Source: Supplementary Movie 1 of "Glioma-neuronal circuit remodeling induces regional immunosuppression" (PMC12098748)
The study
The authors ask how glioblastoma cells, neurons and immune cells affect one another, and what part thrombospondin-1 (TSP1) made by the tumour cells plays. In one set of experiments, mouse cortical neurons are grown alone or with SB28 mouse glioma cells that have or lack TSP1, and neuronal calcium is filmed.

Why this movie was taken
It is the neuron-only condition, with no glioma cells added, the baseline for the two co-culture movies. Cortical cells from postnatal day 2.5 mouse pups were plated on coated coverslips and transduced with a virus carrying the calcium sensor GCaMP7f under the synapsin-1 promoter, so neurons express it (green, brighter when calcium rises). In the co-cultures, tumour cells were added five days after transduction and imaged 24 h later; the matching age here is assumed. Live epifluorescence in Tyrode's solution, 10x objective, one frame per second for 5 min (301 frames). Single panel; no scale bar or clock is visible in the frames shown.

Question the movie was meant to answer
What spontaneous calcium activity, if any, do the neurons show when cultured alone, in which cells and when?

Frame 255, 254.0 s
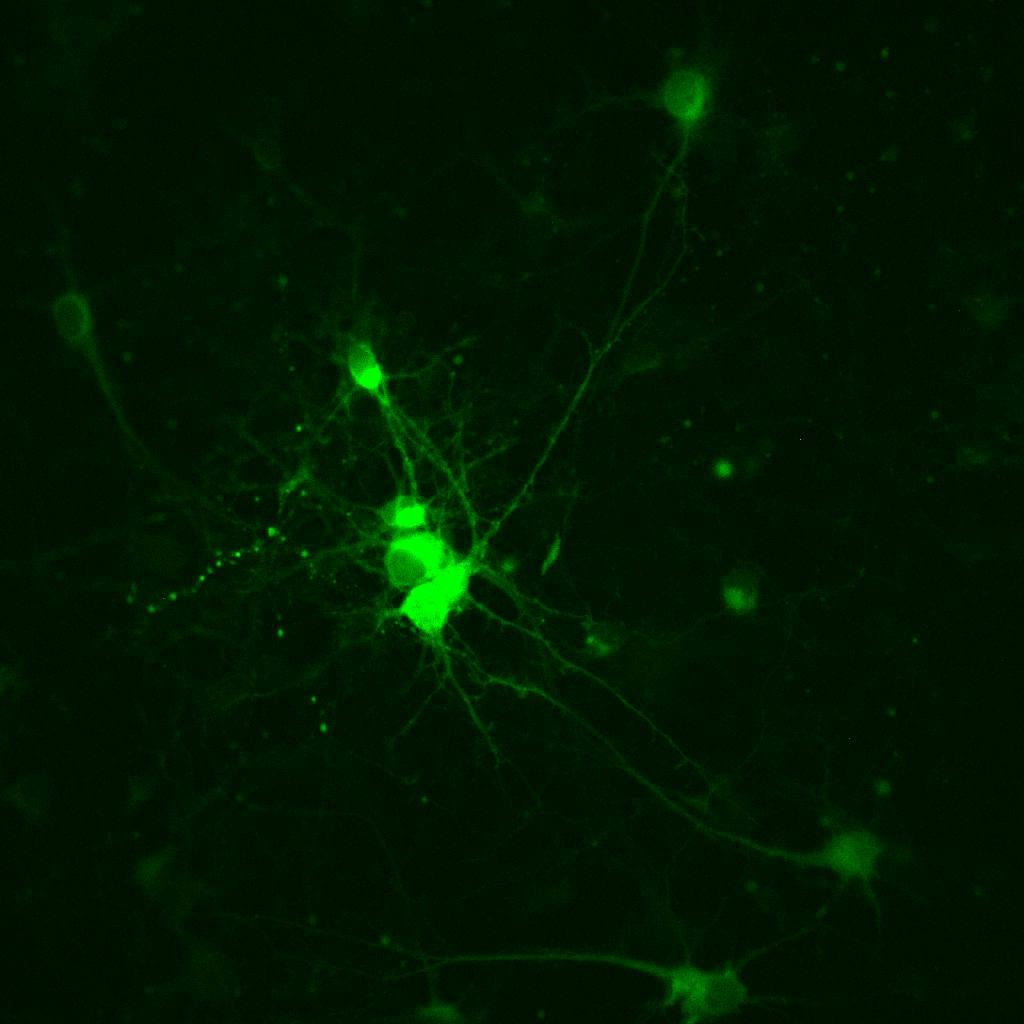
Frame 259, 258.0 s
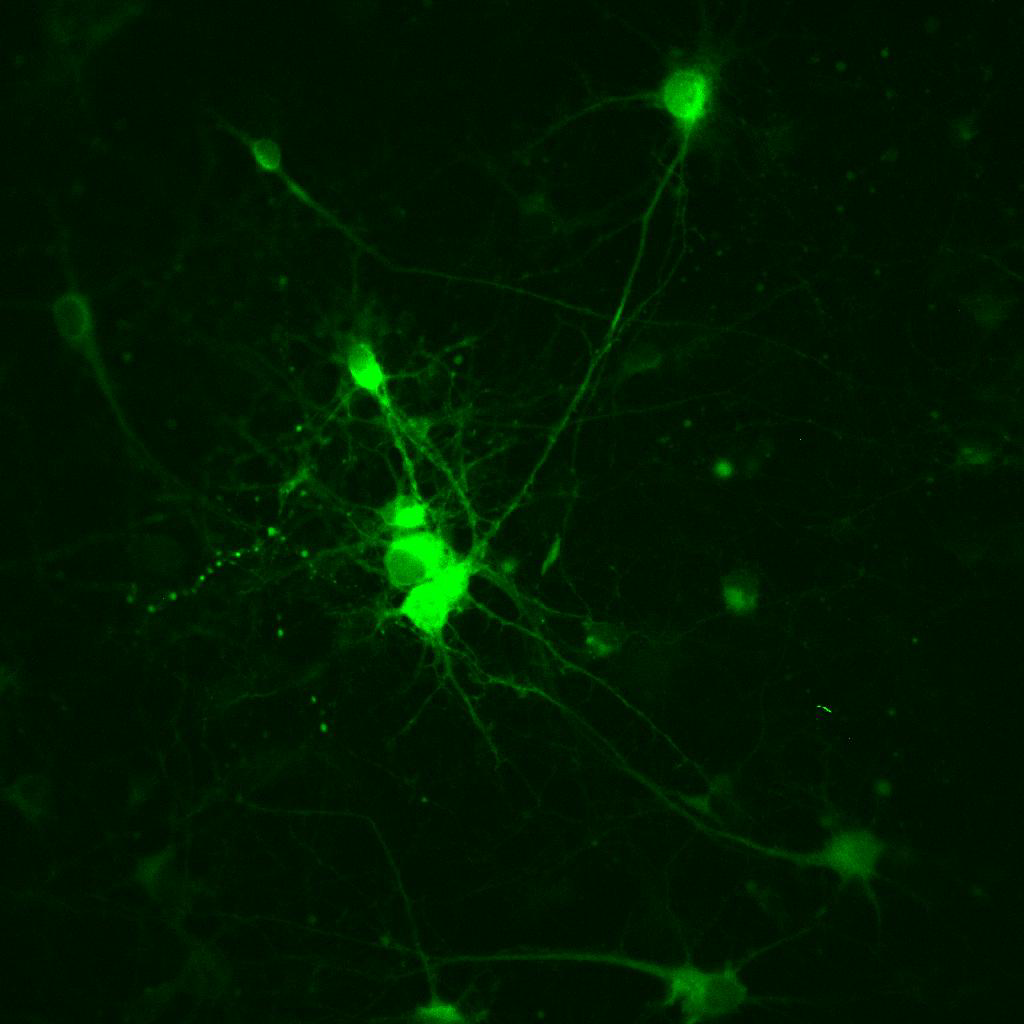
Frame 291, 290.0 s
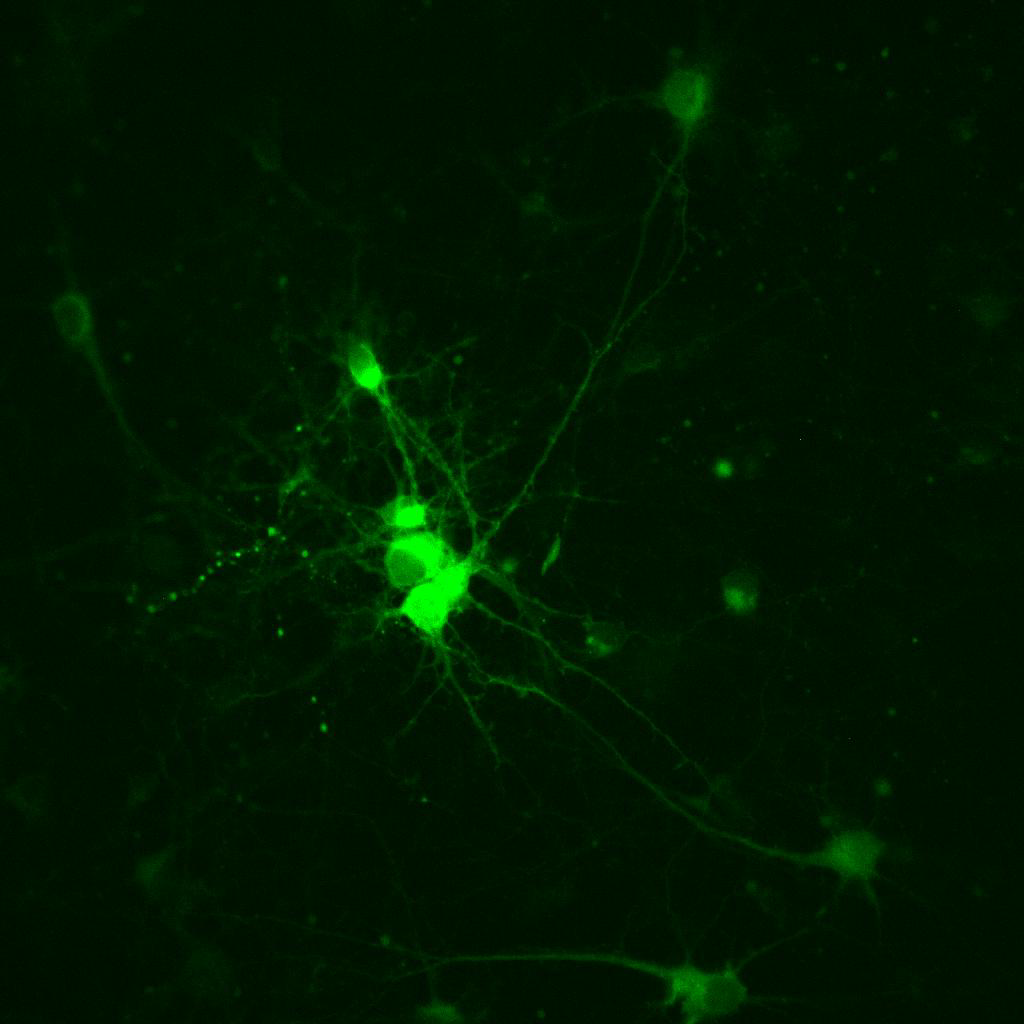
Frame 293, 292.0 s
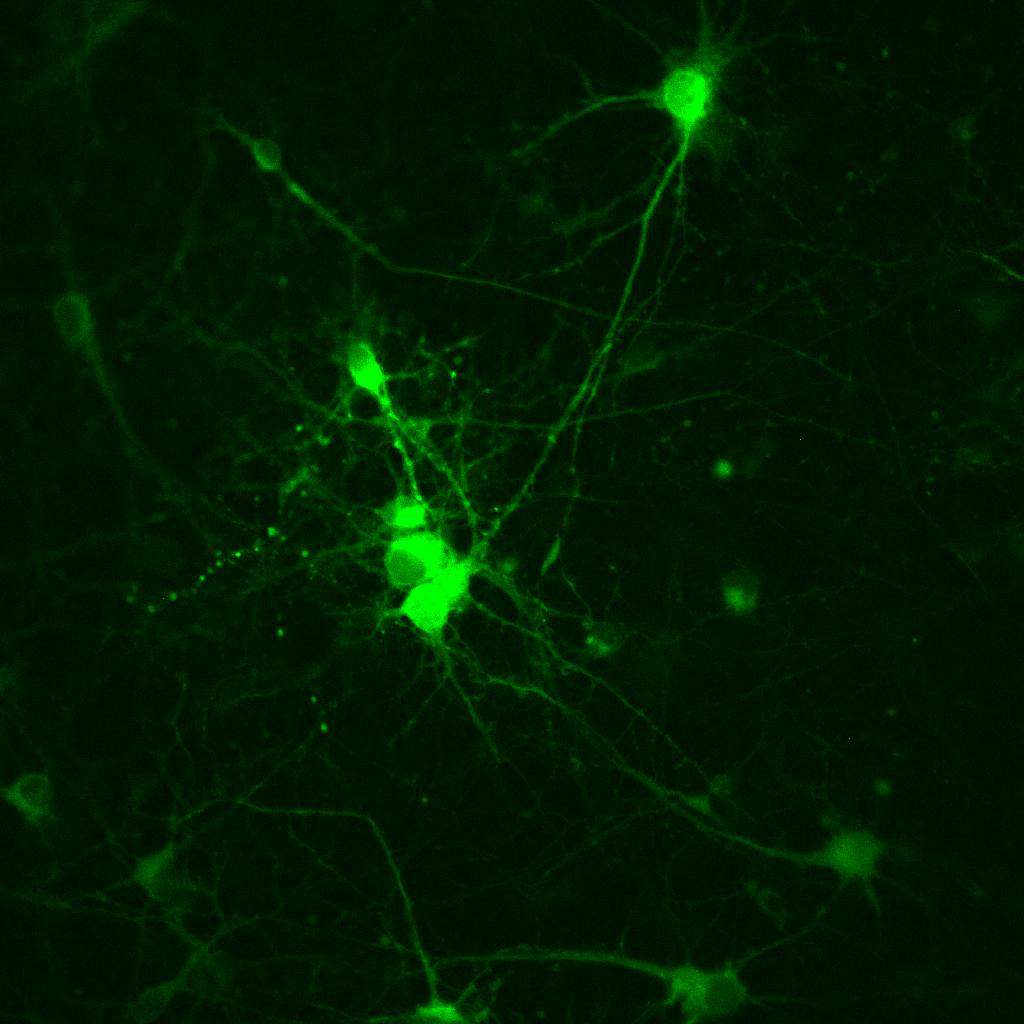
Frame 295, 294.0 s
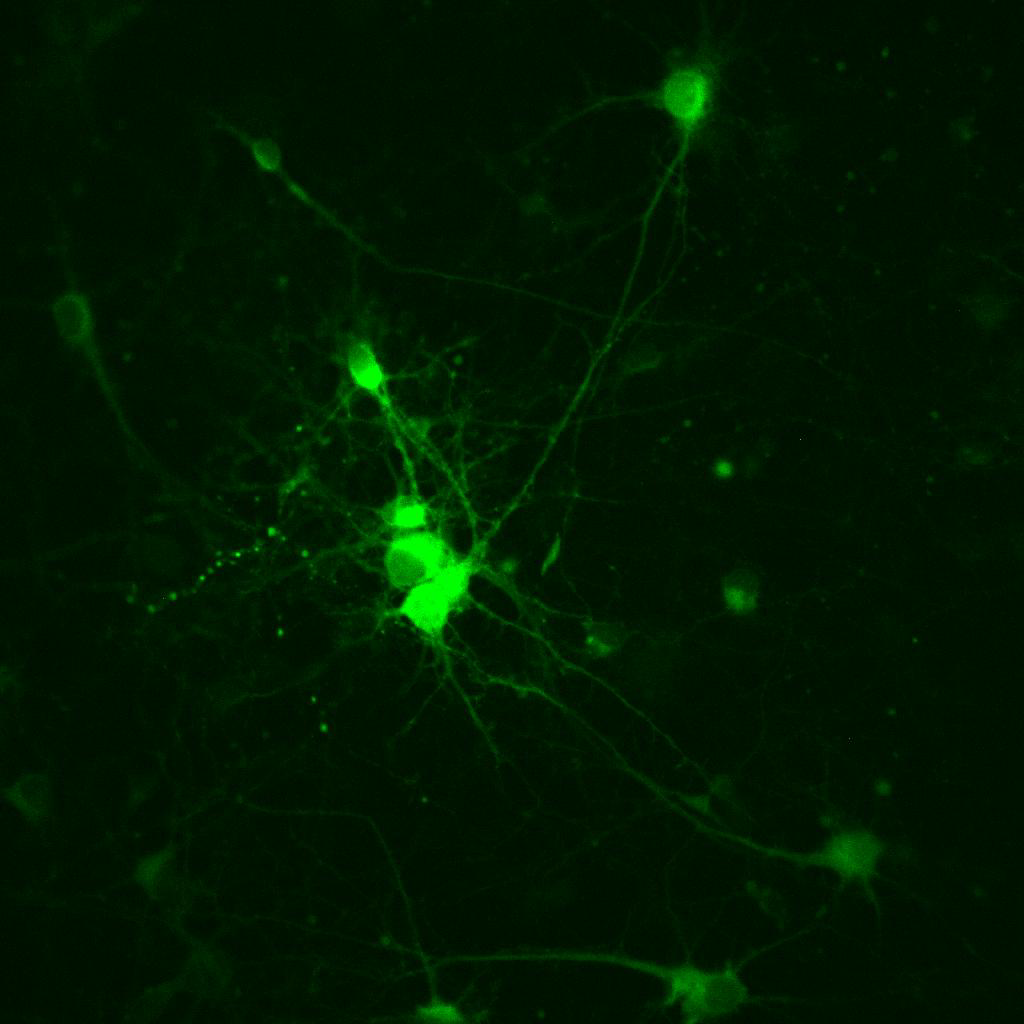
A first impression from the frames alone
Dendritic calcium stays high in one short segment for about 30 s after the seventh burst, then ends abruptly. Seen: the streak stands out at 257-258 s, persists at 265, 274 and 282 s while the soma and neighbouring dendrite recover, and is gone at 290 s; the notes put it at about twice rest until about 284 s, with a fall to near rest by 288 s. The same spot shows no such residue after other bursts, and the eighth burst passes through it normally. Established: spike-evoked or NMDA-receptor dendritic calcium normally clears within seconds, so 30 s of confinement needs a sustained local source or a local failure of clearance. Inference: regenerative release from endoplasmic reticulum, lasting entry at a synaptic contact, or local mitochondrial or membrane stress. The steady level and sudden end suggest a bistable local state. Its place at the axon crossing is suggestive, but this is a single event.

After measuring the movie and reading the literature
Short neurite stretches hold calcium high for half a minute
In one film of neurons grown without tumour cells, two short stretches of nerve-cell branches kept their calcium signal high for about 25-30 seconds and then switched off within seconds, one after a network burst and one with no burst at its start.

What cannot be tested comes first: this film has one colour, one frame per second and no drugs, so the cause of what follows is unknown.

The first reader's streak is real. On the main dendrite of the far upper neuron, a stretch about 23 px long rose with the burst at 255 s, reached a second peak at 257 s while neighbouring dendrite was falling, dipped around 266-271 s, then held at about twice rest until 284 s and was near rest by 286-287 s. It stayed in place, the image shifted by at most 0.16 px, and its width matched the dendrite. After each of five other bursts the same place was within one grey level of rest 10-30 s later, against 31 after this one.

Three parts of the reading change. First, the event is not unique. A second process near the bottom of the field lit up over 16-18 px from 167 to 192 s, again with a dip about 10 s in and an end within 1-4 s, and no burst at its start. A weaker patch appeared at the base of the first neuron's soma. The count is two neurite events in one of three movies. Second, the axon crossing, though about 3 px away, is not evidence of contact: half or more of positions on both processes have a burst-active neighbour by the same measure, and the crossing process was at or near rest. Third, the level was not steady.

The leading account is local regenerative release from the endoplasmic reticulum, at about 40%. The delayed second rise and the event without a burst fit it. One prediction failed: the next burst was not specially weak at that spot compared with the rest of the dendrite, and the burst before the plateau was already relatively weak there. Lasting entry at a contact, local stress from sensor or light, and glial contact remain open.

The co-culture movies show no such neurite event, though the detector recovered 77-79 of 80 planted copies. With one field per condition this says nothing about tumour cells.

The paper does not report it. Its text, Fig. 3 and Supplementary Fig. 12 give whole-neuron counts and kinetics. The nearest opened paper, PMC6839919, shows spontaneous local release in cultured neurons, mainly in the soma and as sparks. What is left is the long hold and quick end in a neurite stretch, not found in eleven-odd related papers listed by ten searches' openings beyond those I opened; older work recalled from memory may cover it.

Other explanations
1. Sustained local entry at a synaptic or other contact (shaft NMDA receptors, local glutamate), about 25%. For: both spots have a burst-active process beside them (2 of 2). Against: that is uninformative, since by the same measure 51-68% of positions on the first dendrite and 48-88% on the second process have one; the crossing process at the first spot is at or near rest throughout the plateau, and 5 of 6 followed bursts left no residue there.
2. Local stress: sensor overexpression, phototoxicity, failing mitochondria, about 15%. For: beaded neurites and very bright cells in the field; slow irregular elevations at other sites, e.g. (578,494), (282,490); GCaMP overexpression gives occasional ultralong events, but at DIV 17 (PMC9699699). Against: both sites return to rest and respond to later bursts.
3. Contact by an unlabelled glial or microglial process, about 8%. For: PMC5007295 shows local dendritic calcium on microglial contact. Against: nothing is visible and that work describes brief transients. Untestable here.
4. Organelle, debris, focus or codec artefact, about 5%. Against: fixed centroid, tiny shift, flat neighbours, width matching the dendrite. For: block compression is visible and there is no second colour, so a calcium-independent change is not formally excluded. The second event's centroid and transverse width were not measured.
5. Failed clearance alone, under 5%: signal rises again after the burst peak and the second event had no burst at onset.

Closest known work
NEAREST: PMC6839919 (opened in passages): spontaneous local ryanodine-receptor release at Kv2.1 ER-plasma membrane junctions in cultured hippocampal neurons, without clear relation to action potentials, in some neurons more frequent just after a global spike. Same: local, spontaneous, separable from spikes. Differs: mainly soma and repeated sparks (it defines sparks as spreading under 2 um). It cites Berrout & Isokawa 2009 and Manita & Ross 2009 for CA1 (not opened).
LEFT AS NEW: a roughly 20 px stretch of neurite held on for 25-30 s, with a dip and a quick end, in 2 processes of 1 field.
PMC5007295 (passages): local dendritic calcium during microglial contact in vivo; brief, contact seen.
PMC9699699 (passages): abnormal ultralong calcium spikes with GCaMP overexpression around DIV 17; local dendritic plateaus not mentioned in the passages read.
PMC7438061 (passages): spontaneous local transients in oligodendrocytes; other cell type.
Leads from memory only: Connor 1988 sustained dendritic gradients; Lohmann and Lang et al. local dendritic transients in developing neurons. If these report similar durations, the novelty shrinks.

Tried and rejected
Drift or focus, moving particle, residue after every burst and sustained firing of the crossing process: rejected for the first event. Emptied store shown by a weaker next burst: proposed from a check, tested along the whole dendrite, not supported. A first version of that test used baseline frames still inside the plateau and was redone. Contact as more than chance: not supported. A faint rise 110-125 px along the same dendrite, 165-215 s, +5 to +10 levels, is too weak to count. Other long elevations were slow, irregular or whole-cell; the strict hit at (686,106) is the soma's burst decay plus its basal patch; strict hits in Movies 2 and 3 were soma or whole-cell. A check printed empty values through an axis error and was redone in a check.

